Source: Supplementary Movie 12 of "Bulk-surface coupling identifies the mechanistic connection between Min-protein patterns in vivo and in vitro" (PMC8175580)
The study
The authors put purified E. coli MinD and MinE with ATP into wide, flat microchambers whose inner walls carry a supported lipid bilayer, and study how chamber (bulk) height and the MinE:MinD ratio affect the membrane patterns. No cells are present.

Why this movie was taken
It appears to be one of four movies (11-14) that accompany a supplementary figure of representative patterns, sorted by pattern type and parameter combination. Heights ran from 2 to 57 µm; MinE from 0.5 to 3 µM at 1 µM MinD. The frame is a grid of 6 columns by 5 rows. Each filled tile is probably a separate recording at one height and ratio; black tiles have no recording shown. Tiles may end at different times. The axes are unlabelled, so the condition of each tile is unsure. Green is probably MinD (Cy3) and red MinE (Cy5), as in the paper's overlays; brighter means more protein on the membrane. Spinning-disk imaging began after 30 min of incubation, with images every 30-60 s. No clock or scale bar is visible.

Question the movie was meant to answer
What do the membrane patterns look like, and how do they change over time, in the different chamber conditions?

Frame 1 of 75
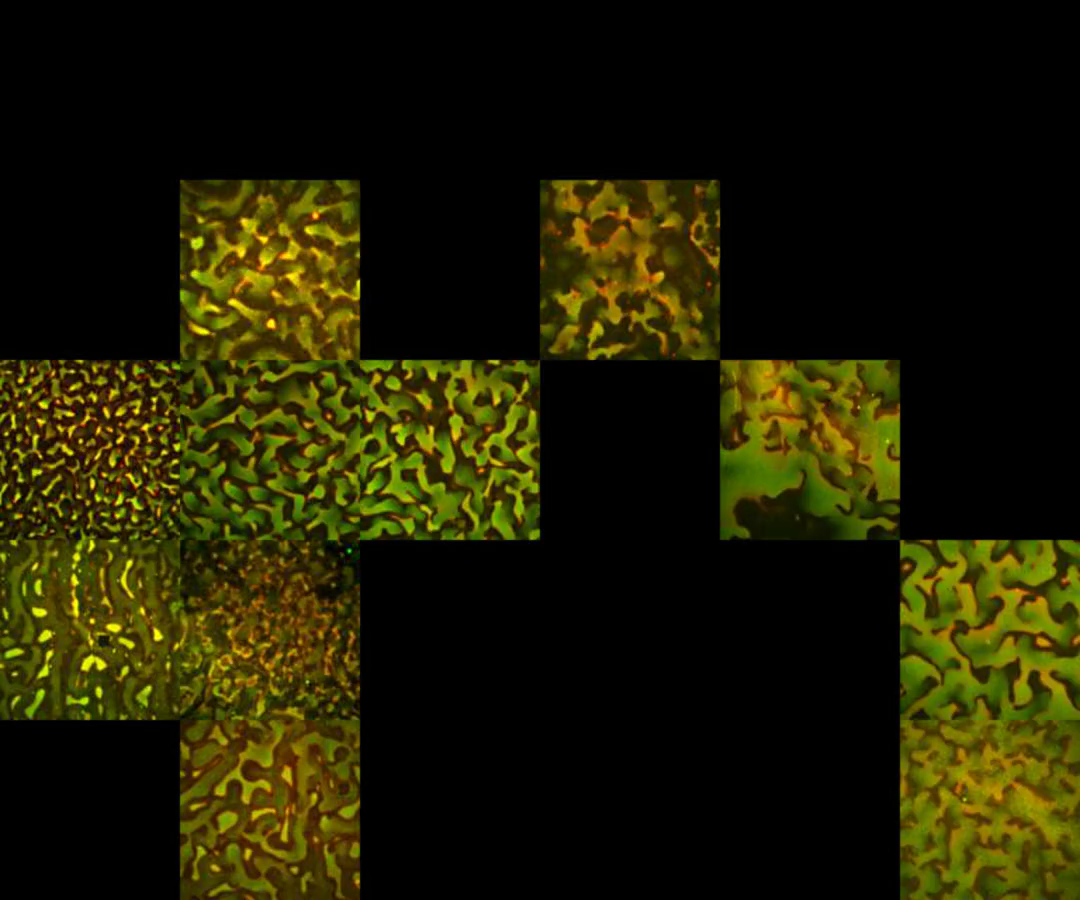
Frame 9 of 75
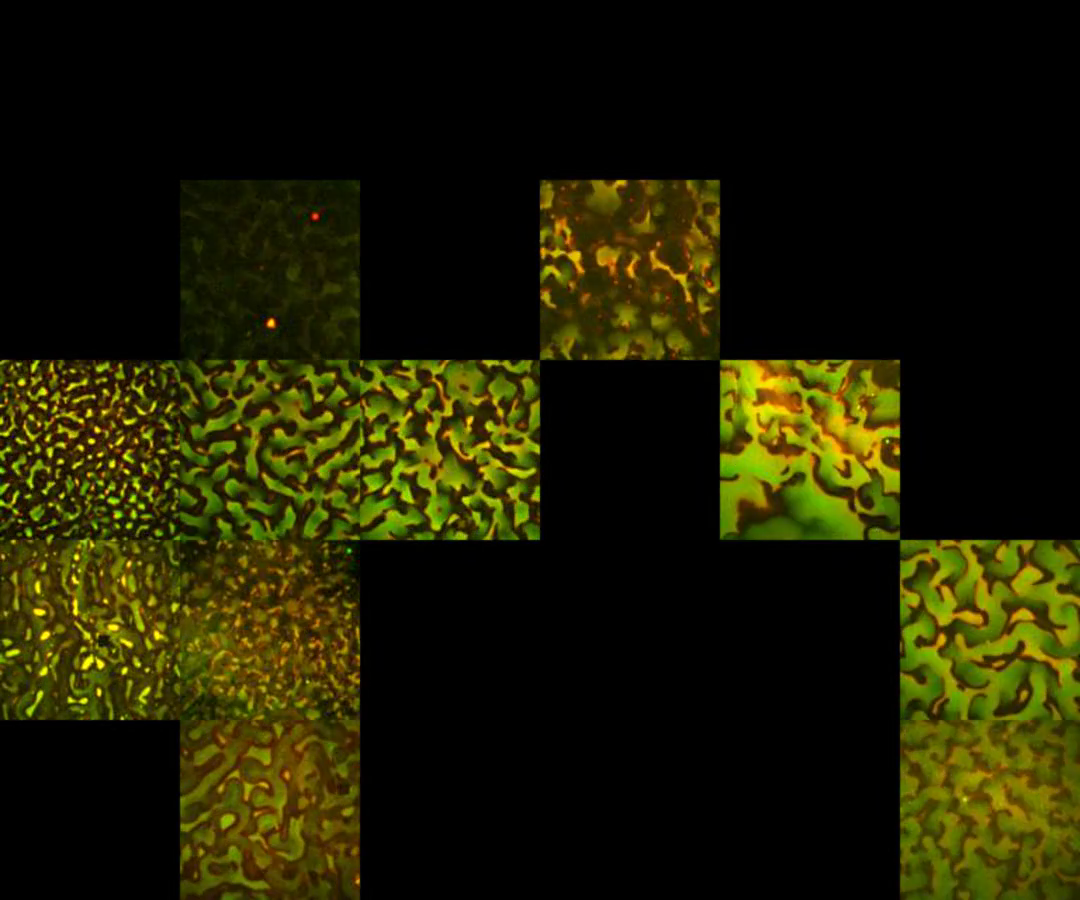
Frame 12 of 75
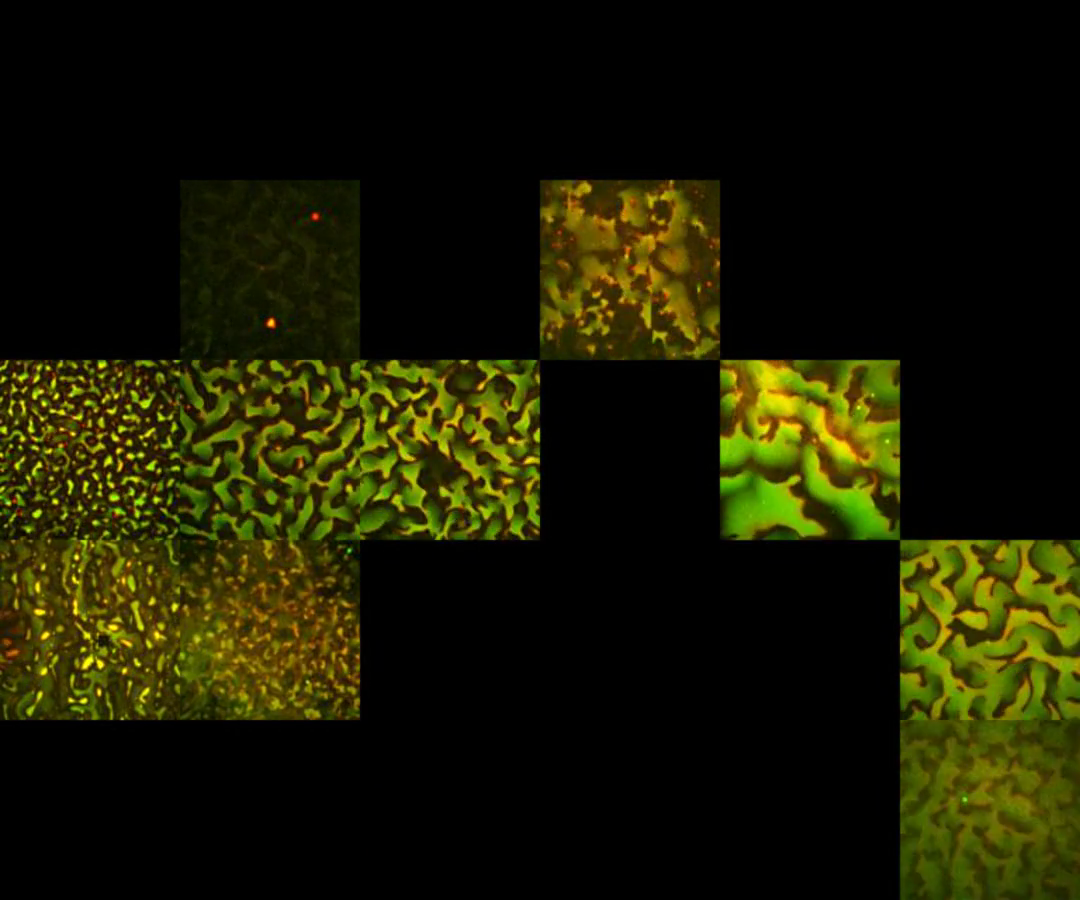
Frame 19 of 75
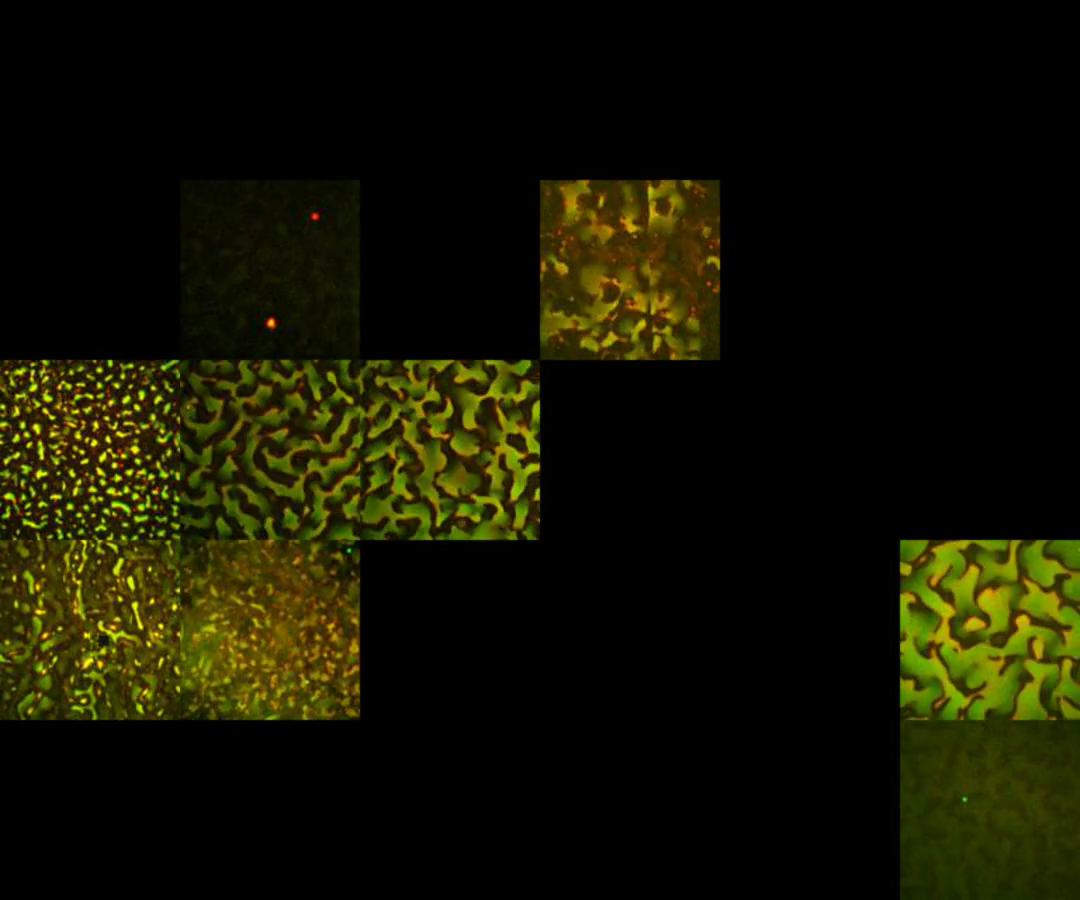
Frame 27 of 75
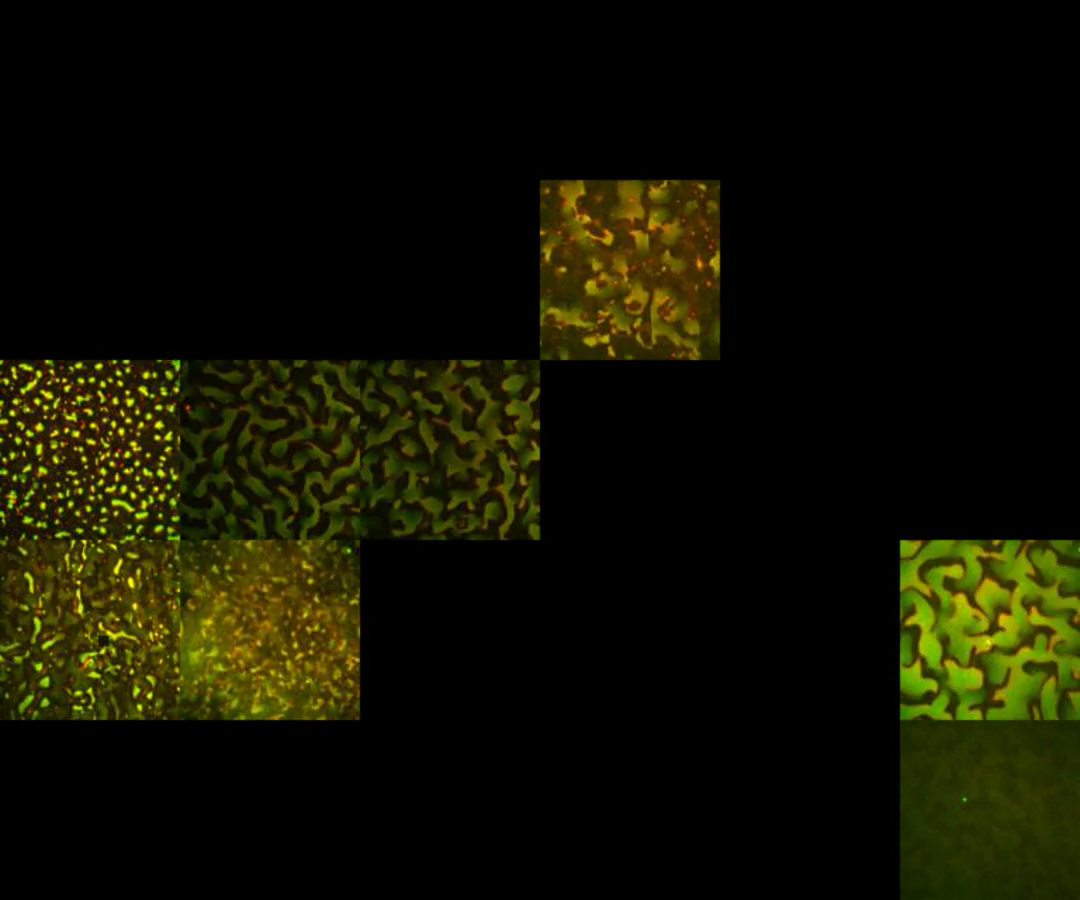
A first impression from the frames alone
The Min cycle slows strongly in some chambers but not in another observed over the same number of images. Frames, from the notes: the medium-domain cycle lengthens from 4-5 to about 6.5 and 8 images and the upper chamber from about 6 to 8-9, while the far-side chamber nearly repeats every third image up to frame 56. Domain width hardly changes as the period grows. Bleaching cannot slow a cycle. Inference: slowing depends on condition, such as height (protein and ATP reserve per membrane area) or MinE:MinD ratio. Stretching the period at constant width also implies slower fronts.

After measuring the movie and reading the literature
Min protein clock slows in shallow chambers
In eight of twelve recordings from chambers up to 25 micrometres tall, the Min protein cycle became 1.5 to 3 times slower over about an hour, while none of five recordings from 57-micrometre chambers slowed by more than about 4 percent; why is untested.

The cause of this effect was not tested: no assay of protein, salt or ATP and no change of light dose is available, and only faster imaging would finally exclude aliasing.

Purified MinD and MinE cycle on and off a membrane in flat chambers. The first reader claimed that this cycle slows in some chambers but not in another. Supplementary Figure 9B identifies the tiles: the slowing pair are 6 and 8 µm tall at E:D 1, the upper one is 15 µm at E:D 2, the steady one is 57 µm at E:D 0.75.

The observation holds. Autocorrelation gives 4.63 to 7.85 frames (6 µm), 4.38 to 6.39 (8 µm) and 5.69 to 9.36 (15 µm), against 3.13 to 3.05 at 57 µm. Subregion ranges do not overlap in the slowing tiles. Wavelength barely changes. Fronts advance less per frame at 6 and 15 µm but not at 8 µm.

Over four movies, 8 of 12 usable recordings at 25 µm or less slow, by 1.5 to 3 times, and 0 of 5 at 57 µm do. Movie 1 carries a clock of one minute per frame: 4.2 to 7.3 min at 6 µm, 3.3 to 10 at 15 µm, 3.3 to 4.9 at 25 µm. Different stretch under one clock argues against a changing frame interval. Four recordings go against a simple height rule: the 2 µm panel shows no drift, though its window is short, and three E:D 2 tiles at 15-25 µm do not slow clearly.

The reader's refutation test was aliasing. MinE normally trails MinD, so an under-sampled cycle appears to run backwards. The far-side tile shows MinD leading, as it should, and thinning a good recording reproduces the reversal. Six distinct recordings, including the 57 µm wave of Movie 1, fail this test. That wave's true period would be about 1.5 min, not 2.9; it still does not slow. The supplement's travelling-wave periods of 2.5 to 8 min may include such aliased values; this is inferred.

Fading does not track slowing, and ATP was regenerated. Ageing of a small closed volume, by protein or water loss, is the best guess.

The paper plots the drift in Figure 1C; the passages I read do not mention it, and Methods extract one period per movie. A later flow study noted slowing in its no-flow control, so slowing with time is known in kind. The height dependence was not found in the searches made. A decisive test: 10 s imaging at several heights and one E:D ratio with varied light dose, then exchange of the bulk for fresh protein.

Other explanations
1. Frame interval changed during recording: about 3%. The 6 and 8 µm tiles end on the same frame, which suggests one multi-position session (inferred), yet stretch by x1.70 and x1.46. Movie 1 panels under one printed clock stretch by x1.74, x3.0, x1.5 and x1.09 apparent.
2. Temporal aliasing of the steady far-side tile: about 5%. MinE normally trails MinD. This tile shows MinD leading by +30 deg, as in the slow tiles, with a green-only waveform of the normal sign. An alias above one cycle per frame (about 0.75 frame) would escape the test; only faster imaging settles it, which cannot be run.
3. Photodamage: about 20% as a contributor. For it: the 6 and 8 µm tiles lose over half their brightness. Against: the 15 µm E:D 2 tile slows x1.6 with hardly any fading (R 86 to 84, G 67 to 63), Movie 1 15 µm brightens while slowing x3, and the far-side tile fades about 29% in red without slowing. Per-tile display normalisation is unknown, so brightness is weak evidence. Light dose was not varied.
4. ATP exhaustion: about 7%. 5 mM ATP, 4 mM phosphoenolpyruvate and pyruvate kinase were present with 1 µM MinD. At roughly one turnover per minute (established order of magnitude) this lasts far beyond an hour.
5. Slow transient of the pattern itself (mass redistribution or mode competition): about 20%. The paper's model has slow hysteretic transitions.
6. E:D ratio or pattern type, rather than height, decides who slows: about 25%, because the non-slowing short chambers are all E:D 2 apart from the 2 µm panel. A 15 µm E:D 2 standing-wave tile does slow.

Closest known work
Nearest: PMC9883515 (opened; flow-channel study). A no-flow control followed over the same time showed some slowing of the wave crest. Same: an unperturbed Min pattern slows with experiment duration. Differs: no chamber-height comparison in the passages read. What is left as new: the size of the drift per condition, its absence at 57 µm (0 of 5), near-constant wavelength, and the phase test for under-sampled tiles.
PMC5217063 (opened): sealed chambers, over 1 h incubation and about 10 min movies, patterns called stable. Differs: too short to see the drift.
PMC6667215 (opened): surface-to-volume ratio shifts protein localisation and wave emergence. Same reservoir idea; no progressive period drift in the passages read.
PMC9177070 (opened): wave mode shifts with time and MinE in artificial cells with ATP regeneration. Differs: a mode change, not period lengthening.

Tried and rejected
Rejected: frame-interval change; bleaching as a necessary or sufficient cause; aliasing of the far-side tile. Alias positive control: keeping every 5th frame of the 6 µm tile turned the phase from +18 to -15 deg and the true 1.4-frame period into an apparent 3.05; keeping every 4th (1.75 frames) gave phase 0, so the test is blind near two frames per cycle.
Not usable: Movie 12 at 2 µm E:D 1 (one weak peak at 9.3 frames, then none), the 2 and 6 µm E:D 0.75 tiles (cycles too long for the windows), tiles of 19 frames or fewer (one window), the Movie 11 2 µm tile (28 frames, second peak 0.07) and Movie 13 low-height oscillations with no peak. Converting frames to minutes through Supp Fig 10B colours gave no single interval, so Movie 12 periods stay in frames. Movie 14 was opened but not analysed.

